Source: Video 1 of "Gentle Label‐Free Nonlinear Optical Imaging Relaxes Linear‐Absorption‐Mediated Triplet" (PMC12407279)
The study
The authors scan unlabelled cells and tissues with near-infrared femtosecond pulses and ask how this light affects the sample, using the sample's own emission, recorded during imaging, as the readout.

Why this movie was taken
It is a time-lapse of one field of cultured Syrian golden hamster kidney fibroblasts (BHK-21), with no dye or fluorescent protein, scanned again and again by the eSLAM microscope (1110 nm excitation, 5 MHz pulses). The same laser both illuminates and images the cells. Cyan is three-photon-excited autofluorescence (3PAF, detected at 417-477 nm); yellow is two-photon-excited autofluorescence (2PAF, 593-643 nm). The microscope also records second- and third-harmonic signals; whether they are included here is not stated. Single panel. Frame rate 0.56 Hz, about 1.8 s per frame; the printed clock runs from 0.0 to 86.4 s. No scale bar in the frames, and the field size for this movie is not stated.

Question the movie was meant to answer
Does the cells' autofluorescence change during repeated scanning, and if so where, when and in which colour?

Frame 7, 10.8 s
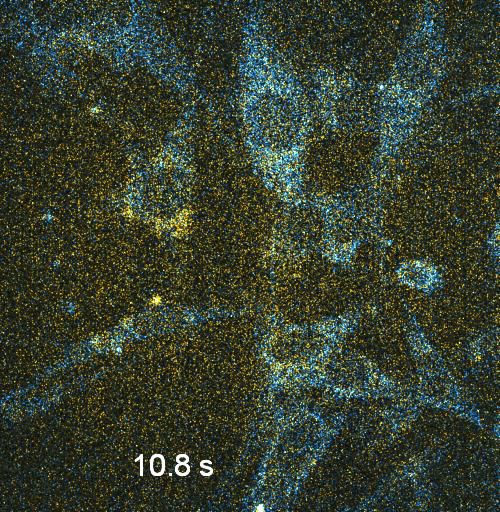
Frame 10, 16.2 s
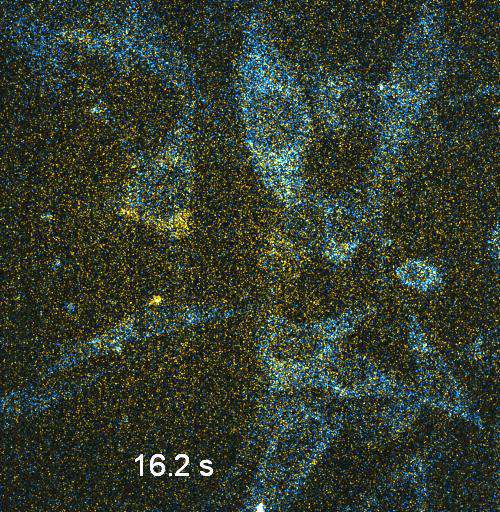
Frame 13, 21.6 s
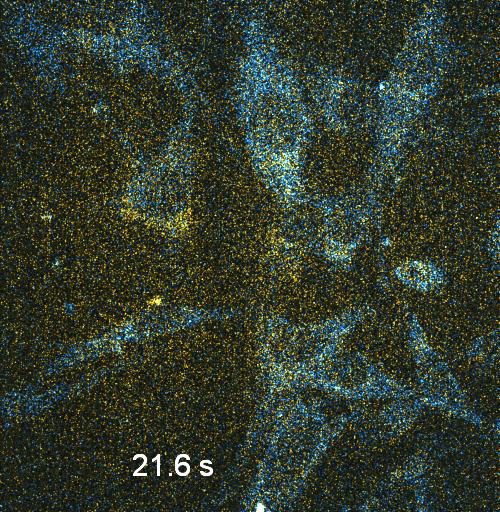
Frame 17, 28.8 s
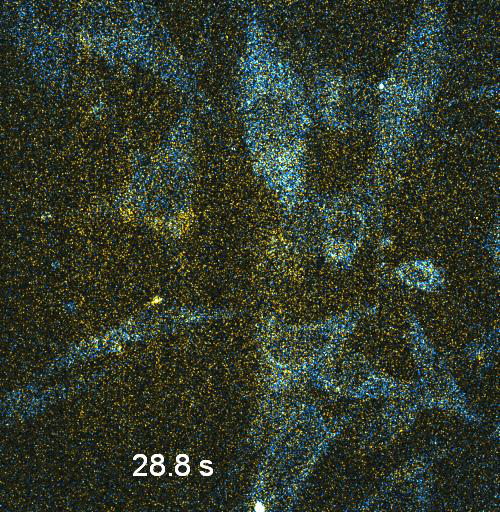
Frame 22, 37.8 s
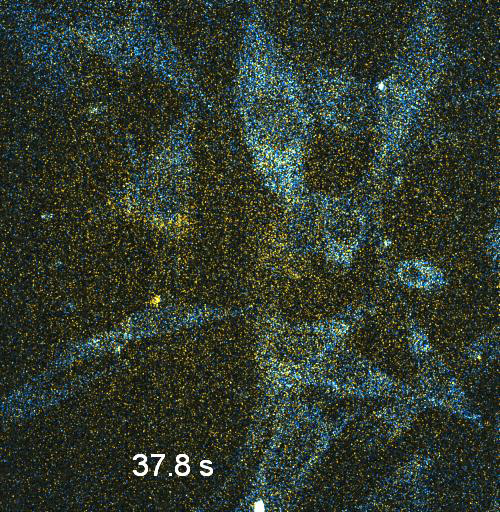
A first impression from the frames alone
Dark, probably nuclear, centres fill in during scanning, at different times in different cells, while a true gap between cells stays dark. Seen: until about 10-18 s several cells have a dark oval ringed by 3PAF. The triangular cell's centre looks largely filled from about 21 s. The upper fibroblast, central cell and lowest cell look nearly uniform by about 45-55 s, and the oval body loses its ring last. The square gap between the upper cells stays dark, so this is not a general rise or haze. This disagrees with my earlier note that the centres vary only within noise. Inference: NAD(P)H or photoproducts may enter or form in nuclei, for example after loss of compartment barriers. Slow axial drift to a plane above or below the nuclei would look the same and is at least as likely. Either answer matters, because drift would also affect the dimming of the patch and compact spot.

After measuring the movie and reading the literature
Cell nuclei brighten partway during laser scanning
In one movie of unlabelled hamster cells scanned for 86 seconds, all 11 measured dark centres, probably nuclei, gained blue natural glow (about 30% after background subtraction, about 10% before), so they stood out less but did not disappear; whether light or a small focus or shape change caused it is untested.

No movie here has a focus lock, z-stack, unscanned control or nuclear dye, so the cause of this change is untested. What can be measured is the change itself, in one field.

Most of these unlabelled hamster fibroblasts start with a dark oval inside a blue (3PAF) cell body. In the whole-movie average the ovals are crisp and roughly 11 um across, so nuclei are the natural reading. The first reader saw them fill in. The pixels support something weaker. Displayed frames are effectively five-frame means, so I compared ten non-overlapping blocks. From the first three to the last three, background-subtracted 3PAF rose in 11 of 11 nuclei, by 8.2 +/- 1.0 grey levels on about 27 (raw: 5.9 +/- 1.0, also 11 of 11). The adjacent rim rose by 2.3 +/- 1.2 (8 of 11; raw zero), and the gap between cells stayed flat. Contrast against that rim fell in 10 of 11, by about 40%, but the fall is individually significant in only 5 of 11. The nuclei still dip in the late profile: they are diluted, not filled. Yellow (2PAF) is insecure, since its raw nuclear change is zero (4 of 11 up). Cell-by-cell timing and the oval body's ring loss are not established.

Focus drift would also move all nuclei together, so 11 of 11 does not exclude it. Against drift, cell borders, cell area, sideways position and most of the cytoplasmic texture hold. For drift, texture correlation slips from 0.42 to 0.33, one thin process dims from 41 to 24 and one speck dims, and none of these markers was calibrated. I put a light-induced nuclear change at about 45%, drift at 28%, shape change at 15%.

Other movies give no clean repeat (0 of 5). In kidney, three discs picked because they changed brighten about two-fold, mostly late, while six of six dark profiles do not; in brain, two of six rise, with their surroundings.

Figure 2a shows this field but marks only the white spots. Table S5 says homogeneous hyperfluorescence is not observable in cell culture. I read only the legend of Fig. S7b, the other hamster-cell panel. Galli and colleagues, the nearest paper opened, saw no nuclear rise near 780 nm, and fly embryos at 1.1-1.2 um showed no rise at all, while Table S1 cites others reporting nuclear damage with strong hyperfluorescence. What remains new is a modest nuclear 3PAF rise in 11 cells of one field. Z-stacks with an unscanned pause and a nuclear dye would decide it.

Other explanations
Slow axial drift, about 28%. For: would move all 11 nuclei together, so 11/11 is not evidence against it; thin process dims, one debris speck dims. Against: edges, area and texture largely hold, but about 1 um is not excluded.
Cell shape change (swelling, flattening, nucleus moving, cytoplasm entering the focal volume), about 15%. For: changes contrast with cell borders still. Against: no visible deformation; untested in z.
Cytoplasm bleaching on top of a slow whole-cell rise, about 10%. For: parts of 'upper' and 'low' cytoplasm dim and random cytoplasm patches fall. Against: the mean rim is flat, and the brightening is not centred on the field.
Noise, smoothing, gain or haze, about 2%. Against: 11/11 rise and a flat gap.

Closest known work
Nearest opened: PMC4208781 (Galli 2014, passages). Same: gradual autofluorescence rise on repeated NIR scanning, including cultured glioblastoma cells. Differs: it reports no rise inside the nucleus, with ps pulses near 780 nm. What is left as new: a nuclear 3PAF rise in 11 BHK nuclei of one field at 1110 nm, cause untested.
PMC4128758 (opened in passages): 1.1-1.2 um fs pulses on fly embryos, no autofluorescence increase (read at 800 nm excitation); this goes against a general effect.
PMC12407279 Table S1 (opened): cites its refs 25 and 38 for nuclear damage with strong hyperfluorescence; those papers were not opened.
König 1996 (two-photon lifetime imaging during UVA/NIR photostress): seen only as a reference in a check, not opened; a lead that could make this already known.
PMC10939229 (photodamage-monitored SLAM): not opened.

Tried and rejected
Single-frame timing: rejected, 5-frame smoothing and noise. Per-nucleus 2PAF ratios: rejected, falling background and near-zero denominators. Oval body losing its ring: not supported. Debris specks as focus markers: noisy and mixed. Thin processes as focus markers: one dims, the other is near zero throughout and uninformative. Kidney discs as a repeat: rejected; few and selected because they changed, later onset, mottled texture, other channels in the composite, and 6/6 dark profiles do not follow. Channel crosstalk: pixel-level only. A simulated or real defocus calibration was not done.

